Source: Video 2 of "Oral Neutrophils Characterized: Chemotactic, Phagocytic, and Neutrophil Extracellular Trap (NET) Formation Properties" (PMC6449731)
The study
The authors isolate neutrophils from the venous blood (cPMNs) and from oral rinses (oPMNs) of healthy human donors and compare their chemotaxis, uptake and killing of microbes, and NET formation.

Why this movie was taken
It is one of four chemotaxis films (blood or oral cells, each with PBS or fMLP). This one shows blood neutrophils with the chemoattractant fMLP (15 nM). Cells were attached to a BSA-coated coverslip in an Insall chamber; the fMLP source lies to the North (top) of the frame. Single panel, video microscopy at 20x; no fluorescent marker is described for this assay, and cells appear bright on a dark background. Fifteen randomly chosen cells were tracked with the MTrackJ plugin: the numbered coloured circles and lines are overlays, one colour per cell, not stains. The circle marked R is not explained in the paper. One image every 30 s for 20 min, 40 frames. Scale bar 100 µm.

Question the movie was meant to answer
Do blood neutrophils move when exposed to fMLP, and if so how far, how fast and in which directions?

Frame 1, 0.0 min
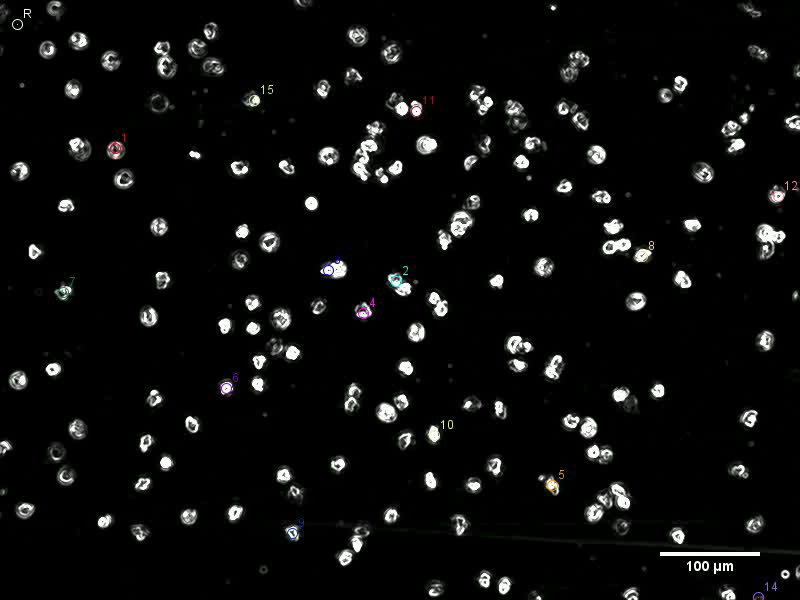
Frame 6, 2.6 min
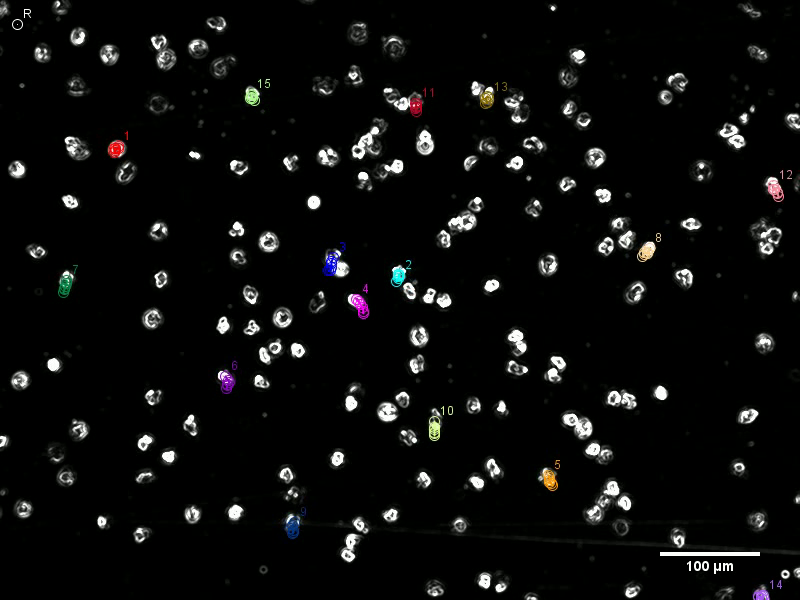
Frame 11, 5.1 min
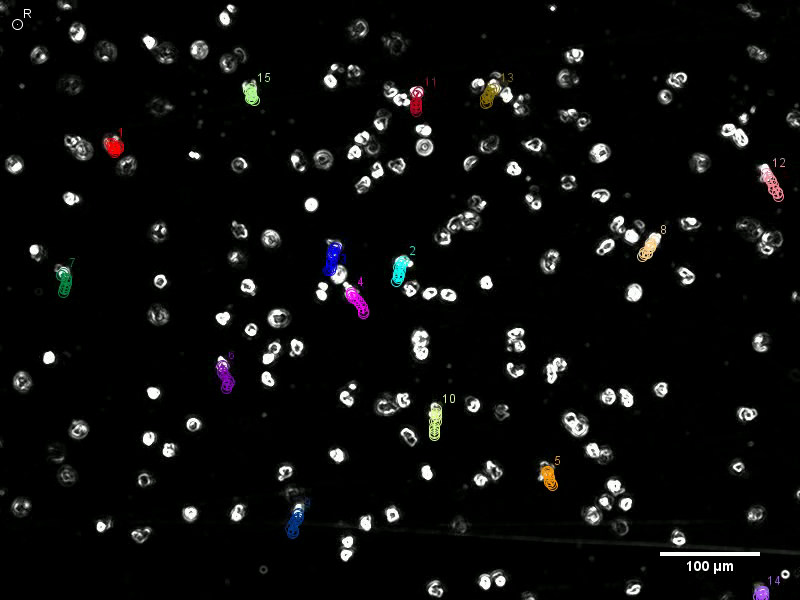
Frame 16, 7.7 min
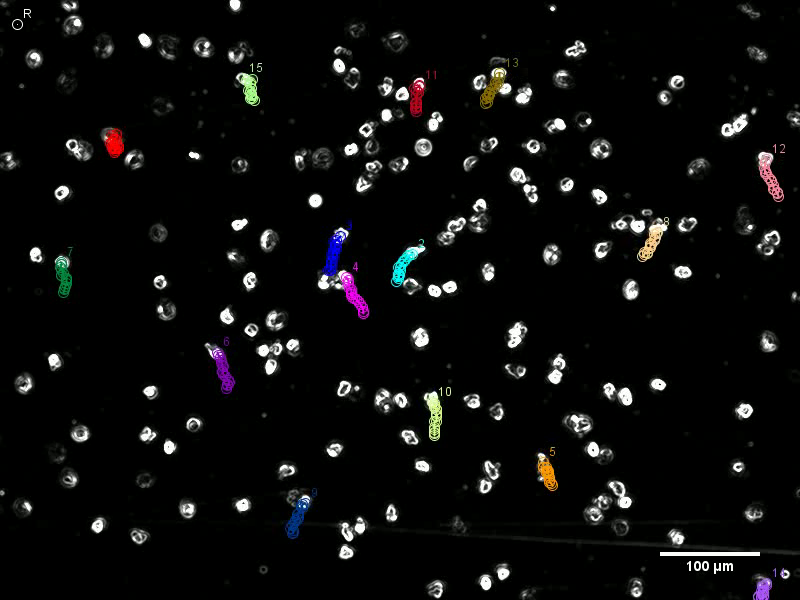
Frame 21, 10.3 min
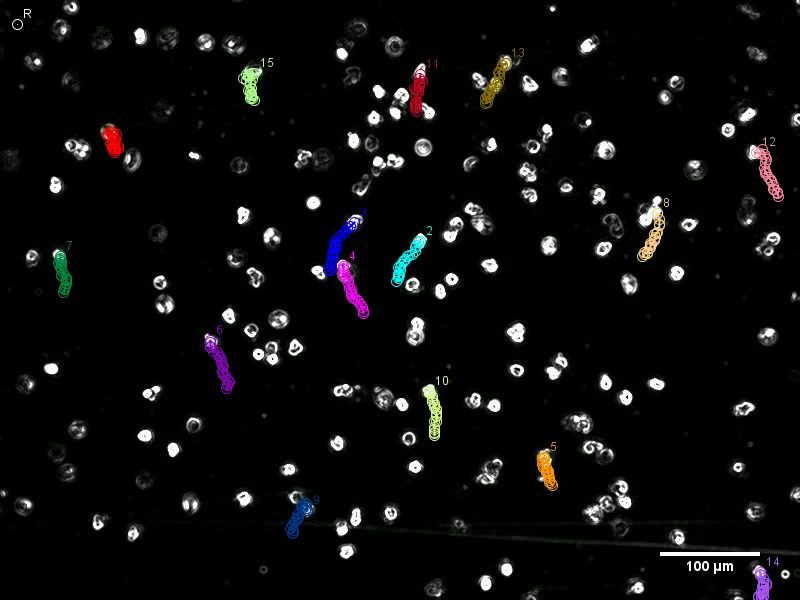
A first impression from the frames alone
Steering accuracy decays while crawling speed is maintained. Tracked paths are nearly parallel and aimed at the source until about 5 min, then diverge, loop and bend sideways, while mean path speed stays near 4 µm/min by the earlier measurements. The compass therefore weakens without loss of the motor. Uniform fMLP is known to support undirected crawling, so a flattening gradient fits. Receptor desensitisation or a slow loss of front-selection bias would also fit. The paper's net displacement would not reveal this time course.

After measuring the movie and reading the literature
Blood neutrophils keep crawling but steer less accurately
In one film from one donor, 12 of 15 tracked white blood cells aimed less accurately at a bacterial peptide source in the second half while covering the same distance on average; the cause was not tested, and a weakening chemical gradient is only the simplest guess.

Neutrophils must both crawl and aim. The first reader proposed that in this film blood neutrophils keep crawling while their aim at the fMLP source fades. What cannot be tested comes first: there is no second blood/fMLP film, no dye image of the gradient and no source renewal, so the cause is open and the claim covers one field from one donor.

For the 15 cells the authors tracked, the fading is there. I rebuilt their paths from the overlay rings and checked them against an independent tracker (r = 0.91 and 0.94). The cosine of heading to North stays near 0.9 for three 3-min windows, then falls to 0.73, 0.65 and 0.64. Paired within cells it drops from 0.91 to 0.61, in 12 of 15 cells (p = 0.0012), while net displacement is unchanged (11.9 versus 12.3 µm). Onset is 10-13 min, not 5. Aim is looser, not lost: over the second half 14 of 15 cells still head within 48° of North, and the fall in northward gain is not significant (p = 0.12).

The rest of the field is weaker evidence. The last third is the least accurate in all 12 analysis settings, but untracked cells do not decline steadily (0.50, 0.39, 0.40, 0.56, 0.33, 0.21), the slope interval includes zero, and 33 paired long tracks give p = 0.23.

Paths do not become less straight, stage drift is small and mostly South, and contacts or nearest neighbours do not explain the loss. Blood cells in PBS have few movers and a brief southward lean, a reminder that one field can show a transient bias. Oral cells hardly move.

The simplest guess is a weakening cue. My diffusion model of a 1 mm bridge gives a steep, rising gradient relaxing over about 10 min, but a 0.5 mm bridge would settle far sooner, and the chamber is reported stable for 24 h with gentle flattening. Neutrophil-like cells in a maintained fMLF gradient keep an approximately constant response after 5 min, which argues against obligatory fading inside the cell. Desensitisation remains possible.

The paper plots whole paths and whole-course indices (Figs 1 and 2); I found no time course. Stabilising gradients have already been proposed to end neutrophil recruitment to fMLP (PMC5507070). What is left is a modest case: looser heading at unchanged displacement within 20 min, and a warning that one 20-min index averages over a changing response.

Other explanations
1. Cell-intrinsic adaptation (receptor desensitisation, loss of front-selection bias). About 0.2. For: crawling persists. Against: steady response in a maintained gradient, though in a cell line. This film cannot separate it from a weakening gradient.
2. Chance, one field or one donor. About 0.2. For: slope intervals include zero, paired untracked p = 0.23, northward gain p = 0.12; the time split was chosen after the finding was stated; PBS cells show a transient early bias too. Against: tracked cells p = 0.0012 at unchanged displacement.
3. Cell-made or local cues (LTB4 relay, neighbours). About 0.1. For: LTB4 blockers reduce recruitment to fMLP. Against: movement toward the nearest cell is 0.15 [-0.01,0.32], -0.04, 0.02; late loss is seen in cells without contact (0.58 to 0.27) and not in those with contact (0.36 to 0.45). Diffusible relay remains untested.
4. Stage drift, or flow carrying cells. Below 0.05. Specks drift little and mostly South; about half the cells stay put.
5. Loss of well-steering cells at the edge. Small: the decline is within the same cells. A choice of easy, well-moving cells for tracking is possible: all 15 travelled North at first, while about half the field did not move.

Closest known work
Nearest, PMC5507070 (opened): human neutrophils stop accumulating toward fMLP at about 90 min, as the gradient stabilises. Same idea; differs in measuring recruitment, not heading. Left as new: only the observation that heading loosens at unchanged displacement within 20 min, in one film.
PMC4422560 (opened): directed speed and bias over time in fMLF; approximately constant after 5 min in a maintained gradient. Same readout, opposite time course, PLB-985 cells.
PMC9395945 (opened): dendritic cells keep direction in steady CCL19 gradients and stop when the gradient is removed. Different cell and ligand.
PMC3001854 (opened): Insall chamber gradients, stable to 24 h with gentle flattening; melanoma cells.
PMC4340045 (opened): same chamber, human neutrophils, fMLP, 40 frames at 30 s; whole-course accuracy in passages read.
PMC5646593 (opened, abstract only): same assay with leukotoxin; no decay stated.
PMC6476516 (abstract seen in a check, not opened): breast cancer cells; accuracy, but not speed or persistence, increases with gradient strength.

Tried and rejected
A first greedy ring reading failed for several cells (clearly 7, 8, 12, 14) and was replaced by global path fitting, in which cells 14 and 15 remain least certain. Whole-frame correlation suggested drift; static specks did not support it. Loss of straightness rejected. Attraction to neighbours and crowding rejected as main cause. Distance from source gave no clean pattern: bottom third 0.56, 0.26, 0.22; middle 0.53, 0.55, 0.36; top 0.30, 0.46, 0.11, wide intervals. Onset at 5 min rejected.

